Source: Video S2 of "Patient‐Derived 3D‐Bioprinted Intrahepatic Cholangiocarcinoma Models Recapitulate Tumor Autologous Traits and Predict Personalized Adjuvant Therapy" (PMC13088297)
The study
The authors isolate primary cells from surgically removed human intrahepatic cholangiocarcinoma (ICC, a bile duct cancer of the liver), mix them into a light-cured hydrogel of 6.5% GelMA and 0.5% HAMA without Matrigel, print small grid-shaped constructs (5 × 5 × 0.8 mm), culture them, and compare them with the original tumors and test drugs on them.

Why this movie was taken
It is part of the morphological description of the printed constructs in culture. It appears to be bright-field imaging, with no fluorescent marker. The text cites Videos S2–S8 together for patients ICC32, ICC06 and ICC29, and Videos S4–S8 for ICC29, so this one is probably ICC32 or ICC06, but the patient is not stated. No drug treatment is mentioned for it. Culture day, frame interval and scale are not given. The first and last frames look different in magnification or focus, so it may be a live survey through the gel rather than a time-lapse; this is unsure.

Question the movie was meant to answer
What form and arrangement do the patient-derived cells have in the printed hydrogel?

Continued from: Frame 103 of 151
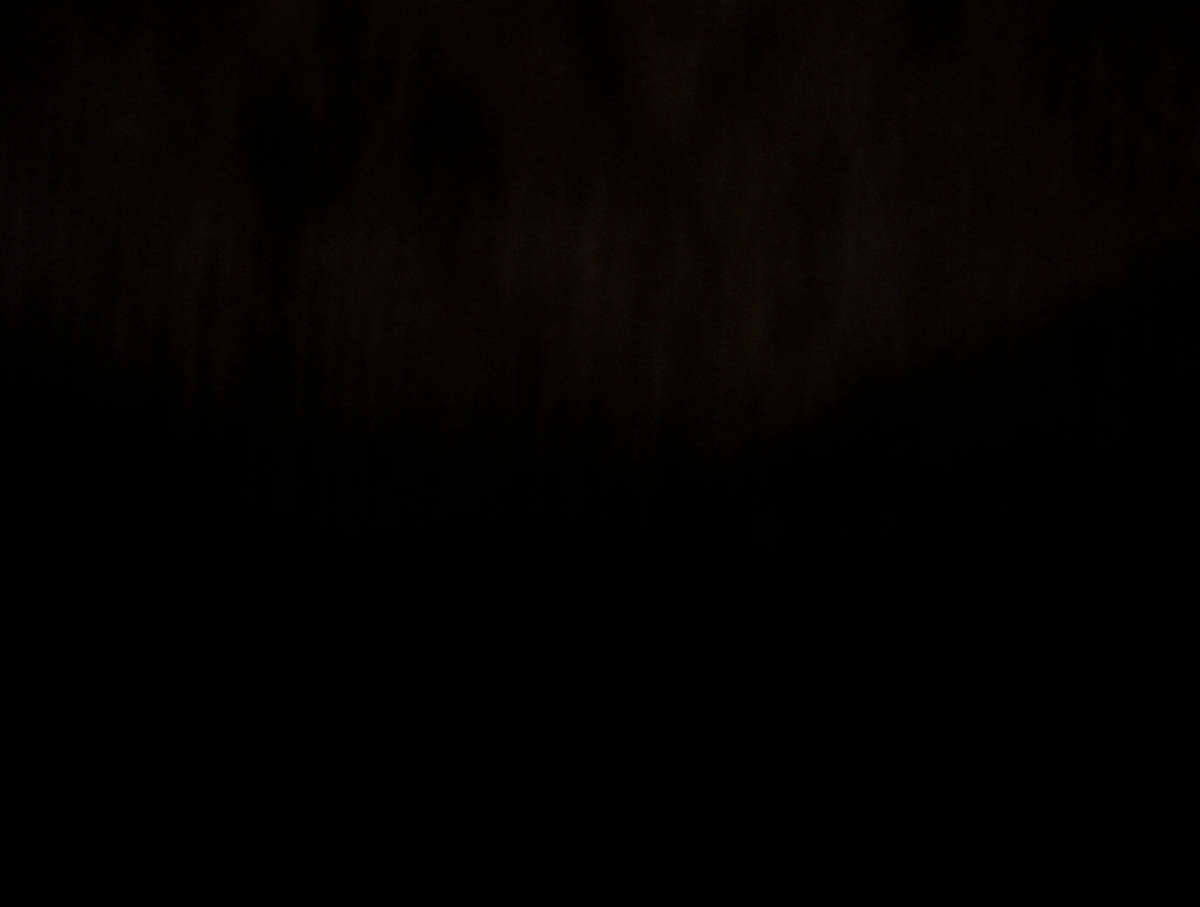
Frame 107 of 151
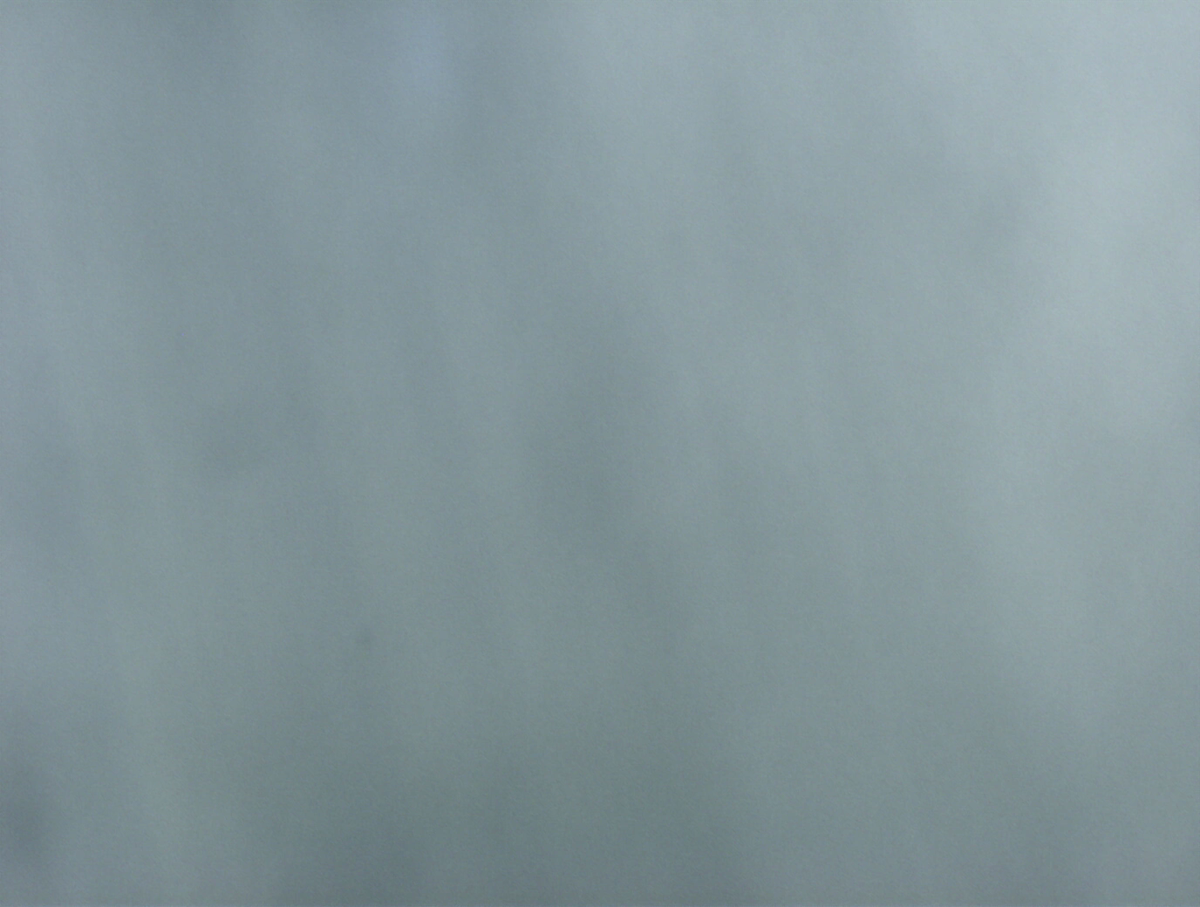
The tumor cells cannot be seen here, and this does not mean that this part of the construct lacks them. Light has returned, but no lobe border, rounded profile or even gel grain is resolved, only broad, soft-edged darker and paler areas. The loss of gel texture along with the cells points to a view far out of focus, probably while a new field or a higher magnification is being set up; cell death or matrix breakdown would still leave fragments and edges.

The darker areas could be thick cell clusters well above or below the focal plane, since packed cells scatter and block more light than hydrated gel. Folds in the gel, its printed edge or uneven lighting could produce the same shading, so they are not evidence of cell arrangement. The earlier mass cannot be matched here, and growth and viability remain unknown.

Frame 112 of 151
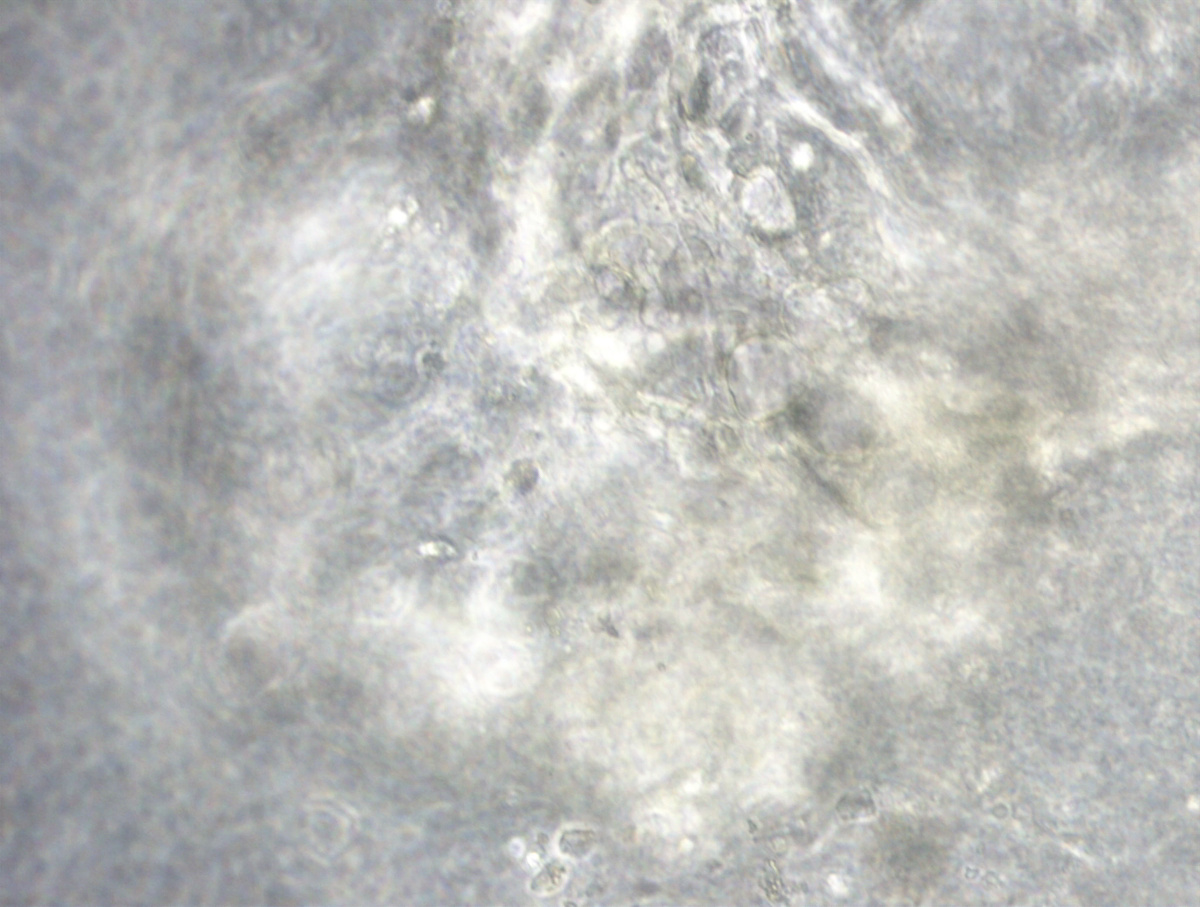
The tumor mass is the same one as before, about doubled again in magnification, so its larger size is not growth. The view passed over fibrous-looking gel with scattered small rounded bodies and then jumped to the place where the lobes meet. The second lobe, dense patch and dark particle keep their relative positions, and the focus is close to the level last seen before the dark break.

The best-focused part is the large lobe's flank beside its neighbour. There small rounded and angular profiles pack together, and narrow strands converge on them or run alongside. The strands could be elongated tumor cells pulling on the matrix, fibroblasts carried over from the tumor, collagen from a tissue fragment, or folds and edge-on stretches of the lobe's own wall. Cholangiocarcinomas are typically rich in fibroblasts and collagen, but nothing here identifies cell type. A clear oval body among the packed profiles could be a vacuole, a small cyst or a swollen, dying cell.

The cloudy areas around them, including the second lobe, are parts of the mass out of focus. Small clumps and single bodies lie apart in the gel, supporting uneven clustering. Viability remains unknown.

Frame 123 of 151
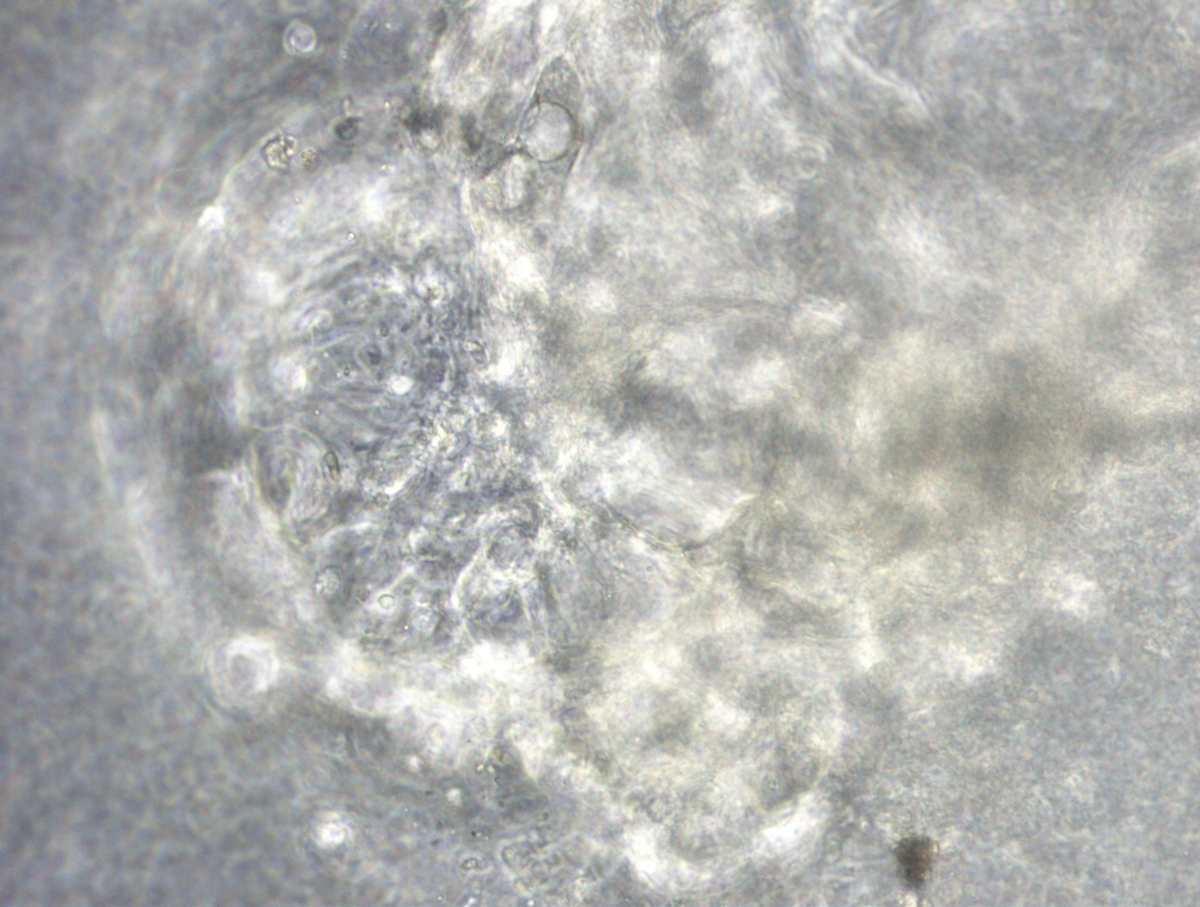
The tumor mass shows its bounded second lobe again, now in finer detail. It stays still for most of the interval. Then the focus moves quickly to another depth: the strands and their packed profiles on the large lobe's flank blur away while the second lobe sharpens beside them, and a dark particle in the gel sharpens with it, so no cells have rearranged.

The second lobe's interior is crowded with small ringed and narrow, curved profiles, some running in parallel arcs. This fits densely packed cells in a wall seen face-on or a solid nest, though vesicles and folds probably contribute. Paler bands curve around it, perhaps the wall's out-of-focus flank or compressed gel. The smaller rimmed lobe adjoins it.

A clear sphere sits inside a tapered envelope where the second lobe meets the large one, the same place where tapered, clear-centred bodies appeared at lower magnification. It could be a vacuolated cell, a tiny cyst or a dying cell. The strands and the lobe thus lie at different levels of one mass, but lumens and viability remain unproven.

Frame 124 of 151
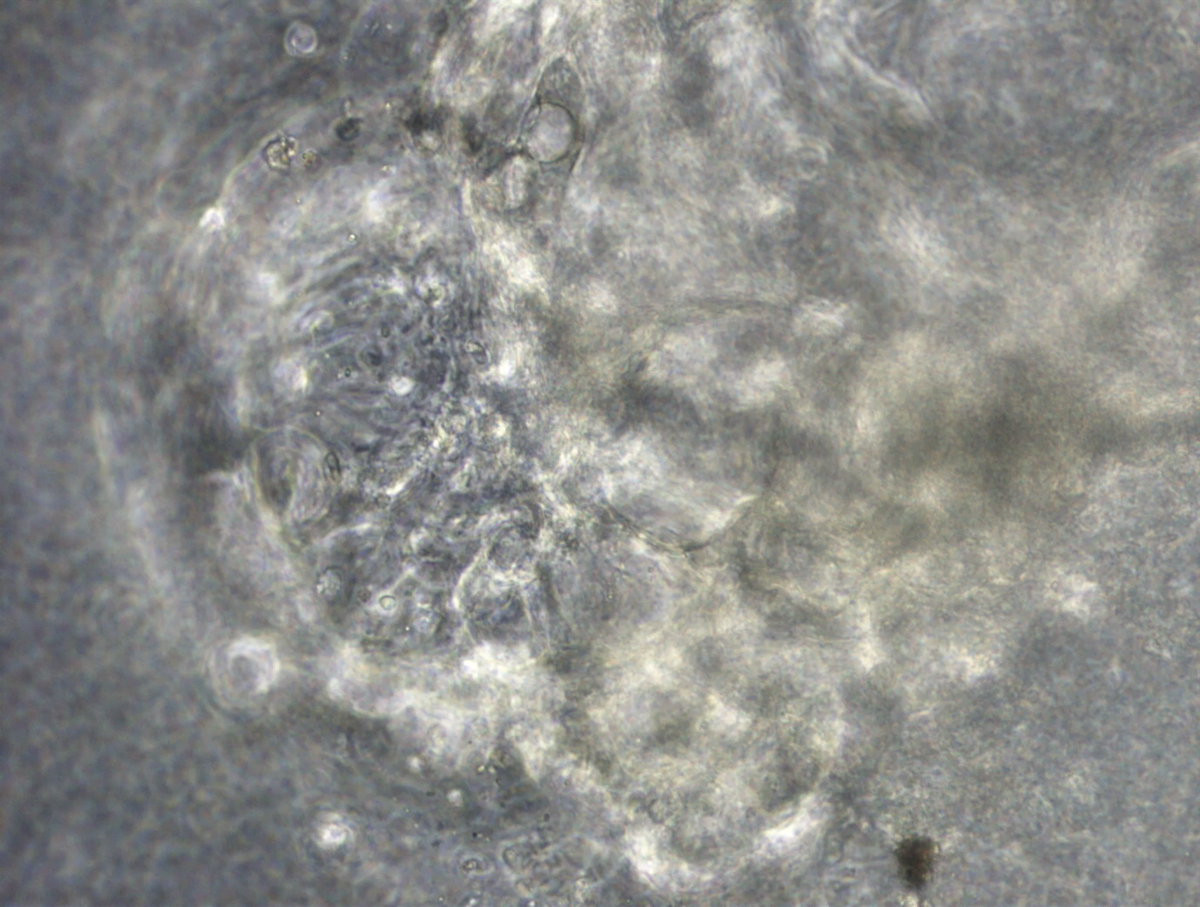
The tumor mass does not visibly change. The crowded second lobe, the smaller lobe and the clear sphere in its tapered envelope keep their places, and no cell divides, detaches or moves. Cells and gel dim together by a similar amount, so this is lighting or exposure rather than a cell response, and one frame says nothing about growth or viability.

The dimmer view does leave one border between the lobes easier to judge. A thin, continuous curved edge bounds the near side of a small pale area and ends where a fainter line meets it, while the interior stays hazy. It lies close to the clear, angular spaces that came briefly into focus a few frames ago, so it could be the rim of one such compartment, a fold in a shared wall, or a crease in the gel. It is much smaller than the second lobe and is probably not another lobe. If it is a compartment, fluid or very loose material may collect where the lobes meet, but without junction or basement-membrane markers this remains a guess.

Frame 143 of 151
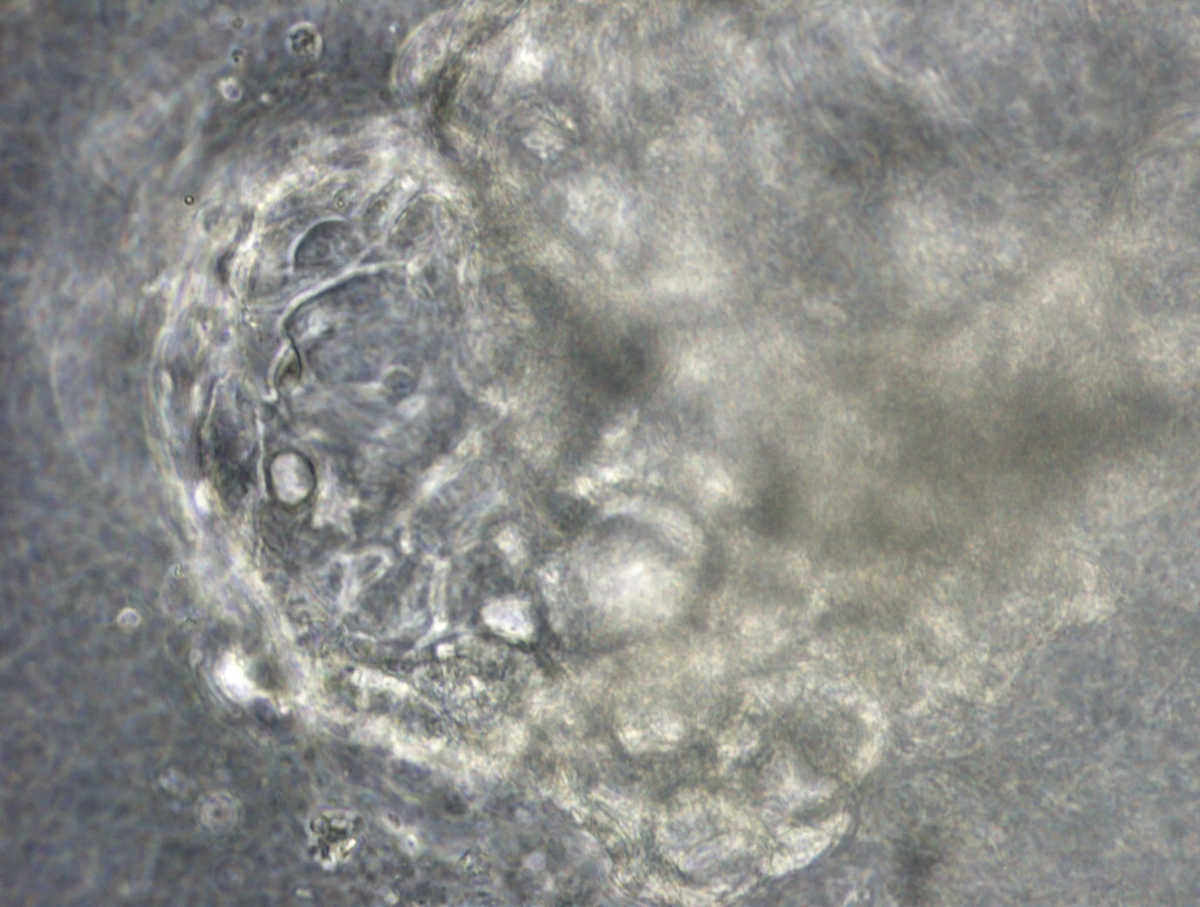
The tumor lobe now shows a thick, layered border around a more open interior, the strongest hint so far of a wall enclosing a space. Focus travels through the lobe: the crowded face gives way to a level with a curved internal edge and clear ovals, then the outer border sharpens while the interior blurs. The internal edge and ovals return in the same places when the focus partly reverses, so the cells have not rearranged.

The paler bands I thought might be compressed gel sharpen into this border, so at least part of them is the lobe's own flank. Narrow profiles along it fit flattened cells or a wall seen edge-on. The internal edge could be an epithelial fold or a partition between cavities, and the ovals small cysts, vacuoles or swollen cells. Cells above and below the focus still haze the interior, so a lumen is more plausible but unproven. Granular clumps in the nearby gel could be small aggregates or dying cells.

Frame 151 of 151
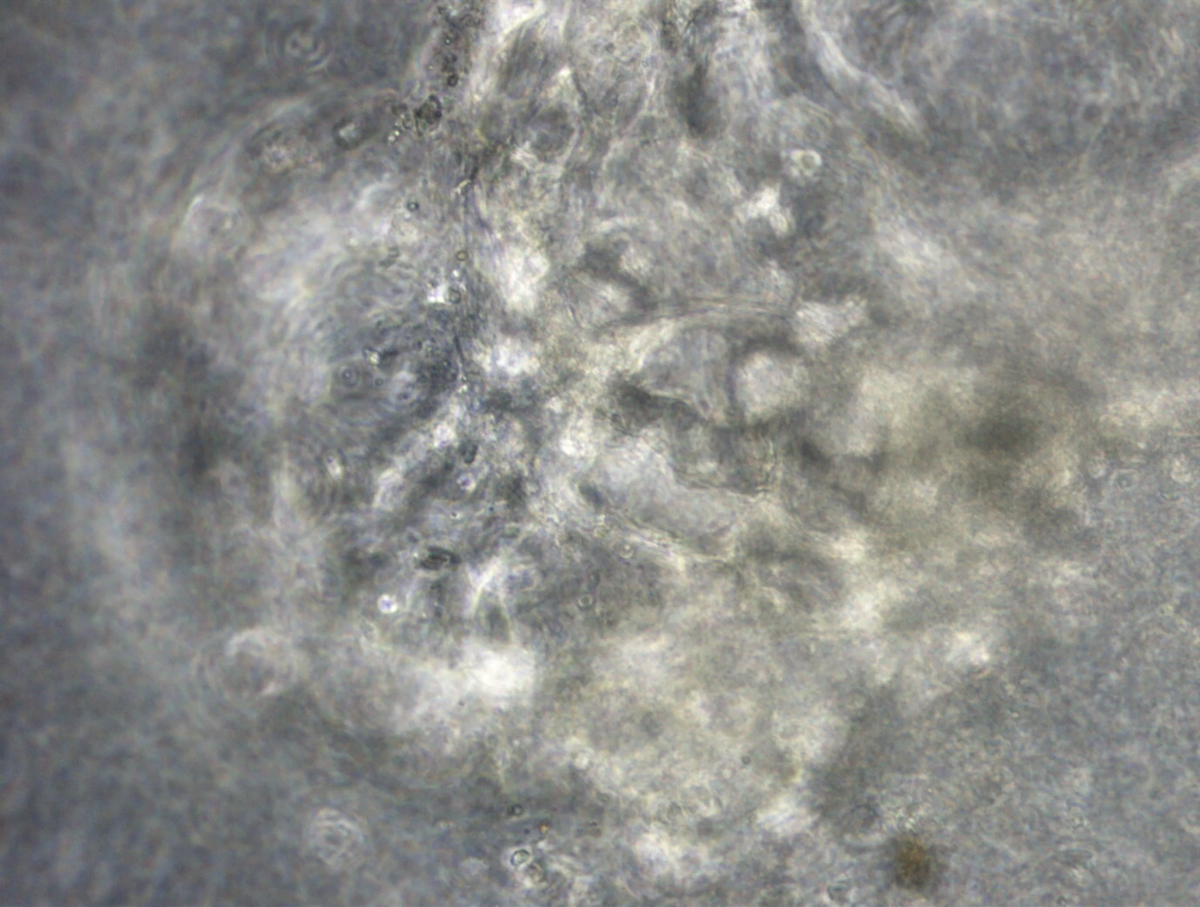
The tumor mass shows different architecture at each level, and the cells stay put as focus travels back through it. The second lobe's layered border and open interior give way to a level crowded with small ringed and narrow profiles. That level then blurs as strands and clear, angular compartments sharpen where it meets the large lobe. The nearby dark particle sharpens and blurs too, so nothing has reorganized.

This supports the reading that the lobes and the strand-rich seam between them are levels of one mass. A crowded face over a more open level fits a domed epithelial wall over a space, although loosely packed cells would look similar. The strands between compartments could be folded walls, stretched cells or stroma, and the fine grains along the junction with the lobe could be vesicles, debris or dying cells.

Overall, the movie shows one cohesive, multilobed tumor mass with smaller bodies scattered in the gel. Whether it grew from single cells or a fragment, contains true lumens or is viable remains unknown.

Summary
Cholangiocarcinoma cells can keep enough of the adhesion and polarity of bile duct epithelium to form cohesive lobes, with the printed gel supplying attachment sites and confinement. Here one multilobed mass sits near the edge of the gel: a large lobe, a rimmed second lobe beside it toward the gel edge, and at least one smaller lobe. Nothing visibly divides, detaches or invades; changes come from focus, light, movement of the view and magnification. Frames 1–42 show the whole mass. After a break with no image (frames 45–48), the same mass returns at about twice the magnification (frames 50–102, with the view wandering off it at frames 51–53). After a second dark break (frames 103–106), it is shown at about twice that again (frames 112–151). Each enlarged view overlays the earlier one at matching focus, so the larger size is not growth. The strand-rich area is the large lobe's flank and the seam between lobes. The dim frames before frame 57 were low light, not a cell signal. No clock is shown, so real times are unknown.

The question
The movie answers it partly. The tumor-derived material forms a compact, multilobed, organoid-like mass with smooth outer borders, an uneven junction between lobes, and many small rounded bodies scattered in the nearby gel. Frame 1 shows the overall arrangement and the separate lobes, frame 79 the second lobe in more detail, frame 98 the cobblestone-like profiles on the large lobe, and frames 123–151 the finer walls, strands and clear compartments. Because essentially one mass is shown, it cannot tell how typical this form is across the construct. Bright field also leaves hollow versus solid, cell type, viability and origin (growth from single cells or a carried-over fragment) undecided.

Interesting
First, the second lobe's layered border and more open interior near frames 133–143 may be an epithelial wall around a lumen. I am moderately confident of a wall and unsure of a lumen. Optical sections stained for actin, ZO-1, EZRIN and KRT19 would test this. Forskolin swelling, which works in human gallbladder organoids [PMC9171199], would test fluid transport.

Second, strands and angular clear compartments lie where lobes meet (frames 60, 91, 151). They could mark lobes fusing or budding, both seen in other cholangiocarcinoma organoids [PMC7903752], or carried-over stroma, which is dense in these tumors [PMC6821022]. Confidence is low. Following one mass daily, then staining E-cadherin, laminin, collagen and fibroblast markers, would separate these.

Third, small rounded bodies appear in a band a little inside the gel edge, above and below the mass (frames 1, 60). As focus moves, the band shifts steadily deeper into the gel (frames 1 to 42, and again 82 to 98), because different bodies come into focus. The bodies therefore probably lie on a sloping layer or surface, and part of the band is only the slice in focus. Settling during printing, better nutrient supply near the surface, or shed dying cells could each produce such a layer. A full focal stack of nuclei with live/dead dyes, Ki-67 and cleaved caspase-3, mapped against distance from the gel surface and starting just after printing, would distinguish them.

